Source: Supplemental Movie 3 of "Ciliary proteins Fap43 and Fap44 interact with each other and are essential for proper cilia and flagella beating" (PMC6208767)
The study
The authors study the conserved WD-repeat ciliary proteins Fap43p and Fap44p, mainly in the ciliate Tetrahymena thermophila, by tagging them, searching for neighbouring proteins, and filming cells in which their genes or inner dynein arm genes are disrupted.

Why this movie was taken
It is the wild-type reference with which cilia of the mutants are compared. A live cell was partly immobilised in 10% Ficoll on a poly-lysine-coated slide and filmed with a high-speed camera through a 63x oil objective (NA 1.4). The image is greyscale, with no fluorescent marker; cilia are seen at the cell edge. It is a single panel of 100 frames, 128 by 250 pixels. The stated recording rate is 200 frames per second, so about 0.5 s if every frame was kept. No clock or scale bar is visible, and the cell's front and rear ends are not labelled.

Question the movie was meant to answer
How do individual cilia move through a beat cycle in a wild-type cell, and how do neighbouring cilia move relative to one another?

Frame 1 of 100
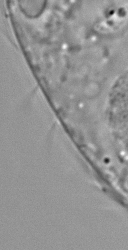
This is the edge of a living wild-type *Tetrahymena*, a ciliate that swims with rows of motile cilia anchored by basal bodies in its cortex. Each cilium contains a 9+2 axoneme. Dynein arms slide neighbouring doublet microtubules, and because the doublets are tethered and the base is anchored, sliding becomes bending. In ciliates generally, a fairly straight cilium pushes water in the power stroke, then returns bent and close to the surface in the recovery stroke. Neighbours along a row usually beat slightly out of phase, as a metachronal wave. Outer arms mainly set beat frequency, while inner arms shape the bend; Fap43p and Fap44p are thought to help hold and regulate the two-headed inner arm, dynein f/I1. This intact cell gives the reference waveform.

The cell looks healthy, with a smooth cortex, vacuoles and a granular body that is probably the macronucleus. Two cilia midway along the edge stand away from the surface at slightly different angles, while others, nearer both ends of the visible edge, lie close against it. The cilia therefore probably occupy different phases of the beat, but one frame cannot give stroke direction or wave order. Stretches that look bare may hold cilia outside the focal plane.

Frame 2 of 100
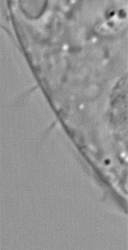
The two mid-edge cilia are sweeping together toward the end of the cell with the large round vacuole. Both were tilted away from that end and are now closer to perpendicular to the cortex, having turned by roughly 20° in one frame (about 5 ms if no frames were dropped). Their bases stay put and the cell body barely shifts, so dynein-driven sliding within the axonemes is moving them. They swing as long, fairly straight shafts, which suggests a power stroke, though the return has not yet been seen. If so, the vacuole end is probably posterior, and the vacuole could be the contractile vacuole.

The cilium nearer the vacuole is further through its swing: its neighbour now holds about the angle it had one frame ago. That hints at a metachronal lag of about 5 ms. Closer to the vacuole, another cilium shows a clear curve and stands farther off the surface, probably in a different phase. At the opposite end, a short, faint projection may be a cilium crossing the focal plane.

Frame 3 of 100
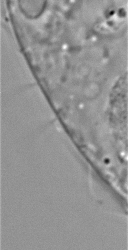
The two mid-edge cilia carry on the same stroke toward the vacuole end, still as fairly straight shafts on fixed bases. The one nearer the vacuole has now swung past perpendicular to the cortex, while its neighbour is just reaching it, at about the angle the leader held one frame ago. The lag of roughly 5 ms has held for a second step, supporting metachronal coordination. Both look fainter, perhaps because they are tilting out of the focal plane.

Toward the opposite end, another cilium now stands off the surface in a gentle curve, its tip pointing away from the vacuole end. It is probably entering its power stroke; the faint projection noted there earlier may have been its distal part. Close to the vacuole, the curved cilium has almost faded, and small dark spots lie at the cortex. These may be cilia seen end-on, as in an out-of-plane recovery stroke, but that is a guess. Cilia nearer the vacuole therefore appear further through the cycle.

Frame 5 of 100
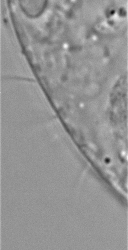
The stroke now spreads to a third cilium. The one nearer the end opposite the vacuole, curved and trailing two frames ago, is almost lost from view in the intermediate frame, then reappears as a faint, straighter shaft swung toward the vacuole end. This supports its having entered the power stroke; a brief tilt out of focus probably explains the gap.

The leading mid-edge cilium is now well past perpendicular and sharply in focus, having turned roughly 25–30° in about 10 ms. That is slower than its earlier step, perhaps because dynein-driven sliding is nearing the point where it reverses, although out-of-plane motion also alters apparent angle. Its follower is only moderately past perpendicular, so their lag now looks closer to 5–10 ms than a fixed 5 ms.

Phase therefore decreases steadily away from the vacuole. If no unseen cilia break this order, the wave runs against the stroke (antiplectic). The recovery stroke has still not been seen.

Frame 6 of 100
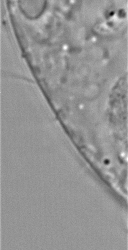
The leading mid-edge cilium is still in its stroke toward the vacuole end, but is apparently slowing. It turns only about 10° in this 5 ms step, compared with roughly 20° early in the swing, and now leans about 45° past perpendicular to the cortex. This fits dynein-driven sliding nearing its limit at the end of a power stroke. The shaft is also gently curved, its outer part lagging slightly behind the base, perhaps through viscous drag or an early change in bending. It has not reversed, so recovery is still unseen.

The follower has almost vanished except for a dark spot at its base, probably because it swung out of the focal plane, as a three-dimensional beat would produce; one frame cannot show that it entered recovery. The third cilium is very faint, but what remains of its shaft has turned by about another 15° toward the vacuole end and is nearly perpendicular. It is therefore still in its power stroke, well behind the leader, which fits the proposed order from the vacuole end outward, although the follower cannot be placed. Close to the vacuole, a faint line beside the cortex may be a cilium lying low.

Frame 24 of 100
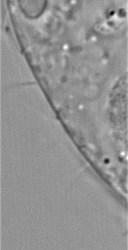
The cilia have now run through a full beat from the same basal bodies, recovery included. After its first stroke the former leader folded down toward the vacuole end. A dark cross-section then moved along the cortex away from that end for about 25–30 ms, and a shaft lifted from it at a strong trailing tilt. The former follower did the same slightly earlier. The third cilium completed its stroke, folded into a curve, and its cross-section crept back for about 40 ms. These marks are probably the cilia crossing the focal plane as they return low and sideways, after dynein-driven bending has reversed.

The former leader is again in a power stroke, having swept about 75° in roughly 20 ms, fastest mid-swing, and it is now past perpendicular. About 100 ms separates this crossing from its last, while the follower's interval was only about 80 ms.

The follower has therefore pulled ahead: the pair crossed perpendicular almost together in the first beat, but the follower now leads by about 20 ms. The cilium nearer the vacuole stroked before both, and the third cilium passes perpendicular last, close behind the former leader. My antiplectic order thus does not hold for the middle pair, and lags are not fixed. Partial immobilisation may disturb hydrodynamic coupling.

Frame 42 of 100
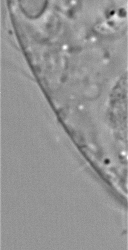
The cilia are still beating from the same basal bodies, and each repeats its stroke, fold and low return. The third cilium bends into a long curve as its stroke ends, with its lower part near the cortex and its outer part lagging, then folds flat within about 15 ms. Its dark cross-section creeps away from the vacuole end for about 35 ms and lifts off as a trailing shaft, which strengthens the idea that such spots are cilia returning low and sideways. The former leader also folds down after its stroke and is trailing again about 25 ms later. Near the vacuole, another cross-section moves the same way.

The former leader then sweeps from just before perpendicular to roughly 60° past it in about 20 ms, ending visibly curved. The cilium nearer the vacuole swings almost exactly in step with it. The former follower was again ahead, but by only about 10 ms instead of 20 ms, before it faded. The third cilium comes last and is only now near perpendicular.

The leader's beat took about 75 ms this time, against 100 ms before, while the follower stayed near 85 ms. The power stroke keeps its direction, but phase spacing varies from beat to beat, suggesting loose coupling between neighbours.

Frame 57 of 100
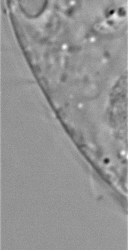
The cilium near the end opposite the vacuole completes its recovery stroke. For about 20 ms a dark spot moves away from the vacuole end, close to the cortex. It then lifts off, and a faint shaft joins it to the surface, tip pointing away from the vacuole. This repeats the low, sideways return seen in earlier beats. Sliding probably now shifts to the doublets on the opposite side of the axoneme, starting the power stroke. This is the third cilium, since its shaft rises from the same base.

Meanwhile the former leader rises from a strongly trailing tilt to about 25–30° past perpendicular in roughly 25 ms, in step with the cilium nearer the vacuole. The former follower precedes them by about 15 ms, then fades. In the three later beats described, the follower has gone before the former leader and the third cilium last, so this order repeats, although the follower's lead has been about 20, 10 and 15 ms. The cilium nearer the vacuole was ahead of all of them in one beat and level with the former leader in the next two. No simple wave with a fixed lag therefore runs along this edge; the cilia may belong to different rows, or be only loosely coupled.

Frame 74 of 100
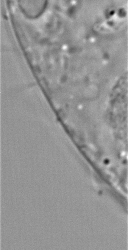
The cilia keep the same beat: the cell holds still, their bases stay put and the waveform is unchanged. The former follower again goes first, just past perpendicular while the former leader still trails strongly. The leader then swings up over about 20–25 ms and ends slightly past perpendicular, while the cilium nearer the vacuole stays roughly 5 ms ahead of it and the follower fades.

The third cilium is last again. Its dark cross-section moves along the cortex away from the vacuole end for about 15 ms, then lifts off over the next 10 ms. This repeats the earlier return closely, so the low, sideways recovery looks like a regular part of the wild-type beat, presumably set by the pattern of dynein activity around the axoneme.

A fourth later beat keeps the same firing order, but the lags are not stable. The follower's lead over the former leader has grown to about 25 ms, and it is already past perpendicular while the third cilium is still returning, nearly half a beat behind. The follower beats a little faster than its neighbours, about 80 ms per cycle against 85–90 ms, so it gains on them. Each cilium can be followed through stroke, fold and return with no extra beat between, which puts the rate near 11–12 Hz.

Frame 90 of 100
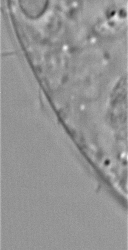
The cilia repeat the same beat from the same basal bodies, and the former leader's recovery is followed clearly. A low mark creeps along the cortex away from the vacuole end, then emerges over about 25 ms as a curved shaft trailing by roughly 65°. The third cilium's cross-section again creeps the same way, lifts off and becomes a short oblique line, so both share this low, sideways return.

The follower again strokes first, passing perpendicular before fading. The cilium nearer the vacuole sweeps from a trailing tilt to slightly past perpendicular in about 10 ms, while the former leader has barely begun. Their lag, about 5 ms last time, is now probably 25 ms or more: the order of the three others holds, but the former leader is taking longer over its return and is falling behind, as loose coupling would allow.

The third cilium nears its earlier posture after 80–85 ms, with a single stroke, fold and return in between. The rate of about 12 Hz therefore stands. The sweep through mid-stroke takes only about 25 ms of that time; the fold and the low return fill most of the rest, so the power stroke is the faster part of the cycle.

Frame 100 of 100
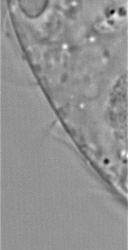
The cell again shows the change from power stroke to recovery clearly. The third cilium, already past perpendicular about 25 ms ago, folds toward the vacuole end into a long curve. Its lower part lies near the cortex while its outer part still stands off, so bending probably starts near the base and drag delays the rest; in wild-type *Tetrahymena* the recovery bend is known to travel from base to tip (PMC12399478). Near the vacuole, a dark cross-section again creeps back in the recovery direction.

The former leader reaches perpendicular, then slows about 30–35° past it and fades. This crossing came about 110 ms after its last, its longest beat so far. Meanwhile the former follower goes from a strong trailing tilt to nearly perpendicular in about 10 ms, beginning its next stroke about 80 ms after the previous one.

The firing order has therefore changed: the third cilium, last in earlier beats, now strokes level with, or slightly before, the former leader. The follower's lead over the former leader has grown to about 55 ms, and it is close to a full beat ahead. In this wild-type cell, each cilium keeps the same waveform at about 11–12 Hz while phases between neighbours drift, consistent with loose coupling.

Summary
A *Tetrahymena* cilium turns dynein-driven sliding of doublet microtubules into bending, which the basal body anchors to the cortex. Throughout about 0.5 s (if no frames were dropped), the bases stayed put. The cell interior only trembled as a whole by about a pixel, so the motion belongs to the cilia.

Each followed cilium swept toward the vacuole end as a long, fairly straight shaft, covering about 100° in roughly 25–35 ms and moving fastest in mid-swing. It then folded toward the vacuole end and returned low and sideways. The return showed in every cycle as a dark cross-section creeping the other way along the cortex for about 25–45 ms before a trailing shaft lifted off. The fold was clearest at about 45, 145 and 495 ms.

One beat took about 75–110 ms, on average 80–93 ms depending on the cilium, or 11–12 Hz. This is within the spread reported for single *Tetrahymena* cilia, 21 ± 9 Hz (PMC12517402); viscous Ficoll may slow the beat here. Waveform and stroke direction persisted, while lags between neighbours changed. Stroke direction suggests that the vacuole end is posterior, since the fast stroke points backward and to the left in other cells (PMC12517402).

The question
The movie answers most of this. In the power stroke, a nearly straight cilium pivots about its base from trailing to well past perpendicular, then slows (frames 2–6, 24, 42). At the turn it folds into a curve (frames 9–12, 28–32, 97–100). Recovery leaves the focal plane, so its full shape is not seen; cross-sections moving back, then lifting into trailing shafts, show its path (frames 10–20, 57, 74, 90). This agrees with reports that the two strokes lie in planes perpendicular and parallel to the surface (PMC12399478).

Neighbours beat in the same direction but out of phase. The middle pair crossed perpendicular almost together in the first beat; the follower then led the former leader by about 20, 10, 15, 25 and finally 55 ms. The third cilium came last in five beats, but in the sixth it stroked just before the former leader. A metachronal wave with fixed lag is not demonstrated; coordination seems loose, and row membership is unknown.

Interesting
1. Recovering cilia cross the focal plane close to the cortex in every beat. This suggests a three-dimensional beat that limits backward drag. I am confident of the path, but not of its full shape. High-speed imaging at several focal depths, or from above, could test it.

2. Neighbours run at slightly different rates, about 12.3 Hz for the follower and 10.8 Hz for the former leader, so their phases drift while each keeps its waveform. The former leader is also the less regular, with beats from 75 to 110 ms. This could mean weak hydrodynamic or cortical coupling, different ciliary rows, or an effect of Ficoll and immobilisation. I am confident of the drift, not the cause. One could track cilia in identified rows over many beats at several viscosities, and in mutants with disturbed basal-body connections.

3. The power stroke slows before it ends, sometimes with the outer shaft lagging in a curve (frames 6, 42, 100). Dynein switching may start near the base, or drag may simply bend the tip. Confidence is low on the cause, since tilt alters apparent angle. Three-dimensional curvature tracking in wild-type and inner-arm mutants at varied viscosity could separate these.

